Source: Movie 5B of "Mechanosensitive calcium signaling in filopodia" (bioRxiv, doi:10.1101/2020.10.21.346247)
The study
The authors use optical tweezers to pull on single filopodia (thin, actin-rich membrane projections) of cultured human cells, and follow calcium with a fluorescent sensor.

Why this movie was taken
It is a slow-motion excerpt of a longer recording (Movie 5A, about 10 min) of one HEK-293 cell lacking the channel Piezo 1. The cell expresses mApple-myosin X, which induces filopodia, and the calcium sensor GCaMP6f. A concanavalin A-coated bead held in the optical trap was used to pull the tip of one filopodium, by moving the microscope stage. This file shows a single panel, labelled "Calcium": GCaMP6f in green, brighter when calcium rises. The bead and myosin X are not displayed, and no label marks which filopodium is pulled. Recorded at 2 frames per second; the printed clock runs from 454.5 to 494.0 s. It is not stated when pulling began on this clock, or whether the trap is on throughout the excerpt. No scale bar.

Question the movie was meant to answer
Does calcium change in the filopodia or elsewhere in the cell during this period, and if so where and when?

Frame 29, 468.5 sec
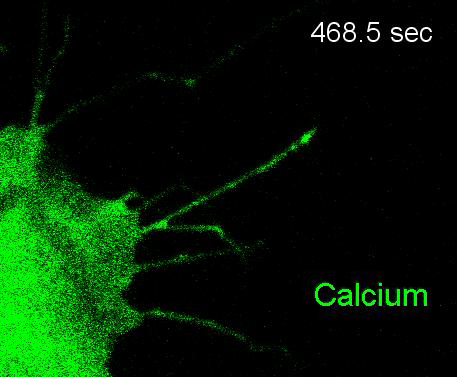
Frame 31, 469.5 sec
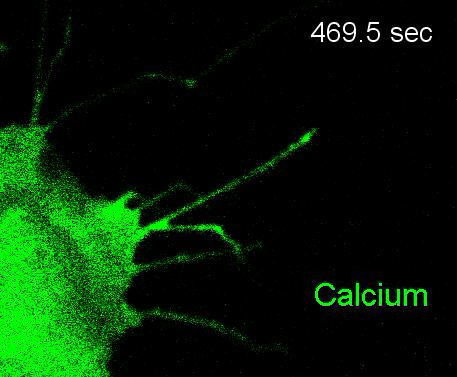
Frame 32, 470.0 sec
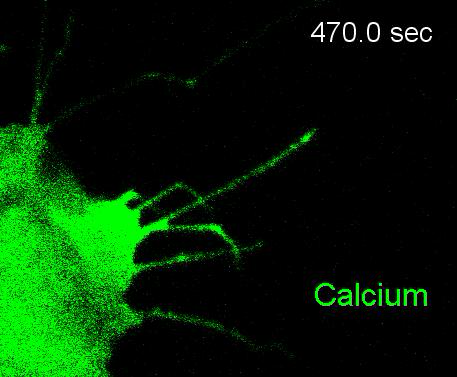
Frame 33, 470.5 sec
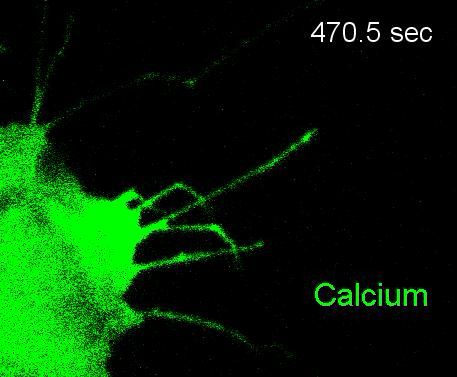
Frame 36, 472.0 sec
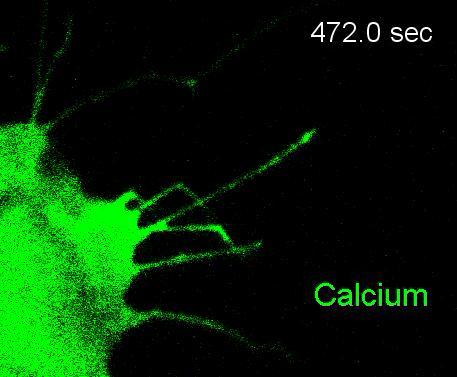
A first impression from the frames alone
A filopodial signal is followed by a single large regenerative-looking burst in the cell body, without Piezo 1. Seen: the shaft rises at 467.0 s, the junction and branch by 468.5 s, and adjacent cytoplasm at 469-469.5 s. The cytoplasm saturates at 470.0 s, and a front reaches the far edge more weakly by about 471 s. The shaft does not brighten during this growth. Known: calcium can sensitise IP3 receptors and recruit ER release. Inference: a thin protrusion may trigger a much larger cell-body response after a delay of about two to three seconds, so the cell gains up the signal instead of passively diluting it. The order could still be coincidence, because it happens once.

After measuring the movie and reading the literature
Filopodium calcium signal precedes larger cell-edge burst
In one cell lacking Piezo 1, one of at least 19 calcium rises in a thin protrusion was followed two to three seconds later by a much larger, short burst in the neighbouring cell edge, as the authors themselves report; whether the protrusion caused it, and where the calcium came from, is untested.

What could not be tested comes first. No file here empties the ER and cleanly scores cell-body bursts, blocks IP3 receptors, or images the burst without saturation. Cause and calcium source are therefore open.

What is seen: a filopodium of one Piezo 1-null HEK cell lights up at 467.0 s, and three seconds later the cell edge behind it saturates. The junction climbs from 24 to 114 grey levels between 466.5 and 469.0 s, the hooked branch jumps at 468.5 s, and adjoining cytoplasm rises clearly at 469.0-469.5 s. Far regions peak by 471 s, more weakly. It is the only large burst in Movie 5A (12,032 px above running median; next 323), against at least 19 shaft rises.

Amplification is likely but not proven. Cell fluorescence rises at least ten times more than the filopodia held in excess, and they are not drained. The junction then stays bright about 16 s while the cytoplasm recovers. Saturation and unknown influx weaken both arguments. 'Regenerative' is not supported: the rise shrinks from +136 to +12 with distance and the front slows, and an opposite-side filopodium stays silent.

The causal link is weaker than the order suggests. Only 1 of 3 junction rises in the excerpt gave a large burst; at 492.5 s a cell-wide step came before the junction; another small step came at 465 s, before the shaft rise; and mid-cytoplasm creeps up from 467.0 s. A random event would fall within 5 s after a sampled shaft rise about one time in five. In favour, the burst starts at the junction, and the 462 s shaft transient, which left the junction dark, had none. Among three other pulled cells, one (Movie 4) brightened during its strongest filopodial event after two rises without effect; thapsigargin Movie 6 is ambiguous.

The source preprint already reports this: 4 of 11 stretched against 1 of 11 unstretched cells, with this event named at 472 s. Those counts do not differ significantly (p = 0.16). Figure 2, the only figure opened, is the same cell. Aligned to the movie with an inferred 48 s offset, it puts the burst about 150 s after the trap was switched off, so it follows ongoing filopodial activity rather than the pull.

Nearest opened work beyond the preprint is PMC3907062, growth-cone filopodial entry without pulling. New here are only timing, fall-off and counts. Verdict: real, already reported; amplification plausible; regeneration unsupported; ER recruitment untested.

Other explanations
(1) Passive overflow from filopodium or junction, about 15%. For: order, graded fall-off, and a small cytoplasmic rise (about +40) with the second junction rise at 482-486 s. Against: amount comparison, and similar junction levels giving one large and one small response; saturation weakens both. 
(2) Independent or common earlier cell event, including coincidence, about 30%. For: 19 sampled rises give about 19% chance that a random event starts within 5 s after one, and this undercounts, since 4 s sampling misses transients such as that at 462 s; cell-wide step at 465 s; cell-before-junction order at 492.5 s. Against: the burst starts at the junction. 
(3) Mechanical pull at that moment, about 3%. Fig 2C marks the trap off; aligning tip peaks (movie 336/348/364 s, figure about 288/300/316 s) and the junction event (468 vs 420) gives a clock offset of about 48 s and trap-off about 320 s, so the burst is about 150 s later. The alignment is my inference; the bead shift at 300-304 s does not match 320 s. Cell-generated tension is not excluded. 
(4) Focus or display artefact for the burst, about 2%: bright field unchanged, thin filopodia brighten too. Red signal also rises with green in both Movie 5A (34 to 81) and Movie 4 (18.7 to 23.7), probably bleed-through or colour compression, so no independent reference exists. 
Mechanism within the best explanation, surface excitation by L-type influx rather than ER: paper's filopodial signals need external calcium and survive thapsigargin; the silent opposite-side filopodium argues against cell-wide depolarisation.

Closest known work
Nearest, opened in passages: source preprint 10.1101/2020.10.21.346247. Same event, same movie, same causal reading. Left as new here is only description: the 1-2 frame lead of the junction, the fall-off with distance, the amount comparison, and 1 burst per at least 19 rises. 
PMC3907062 (opened, passages): filopodial calcium entry in Xenopus growth cones starts mostly at tips; filopodial and global transients both shown; no pulling, and no filopodium-triggers-body claim in the passages read. 
Not opened, abstracts only: PMC5146291 (L-type channels at cancer-cell filopodia); PMC5960674 (optical-trap force causing calcium transients in neuroblastoma cells); PMC9071165 (model of all-or-nothing spine-to-dendrite calcium switch with an ER organelle; conceptually closest to amplification). Four further searches showed no closer case.

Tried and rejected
Red channel as focus control: rises with green, unusable. Median-residual count of cell-wide transients: finds Movie 4, but focus steps in Movies 1 and 2A hide weak signals. Thapsigargin Movie 6 as an ER test: rises small and mixed with growth of the base. Wave speed: prevented by saturation and 0.5 s sampling; rough estimate only. Bead shift at 300-304 s as trap-off mark: does not match the aligned Fig 2C. Movie 10 could not be opened; a last supplement read was refused for lack of calls.

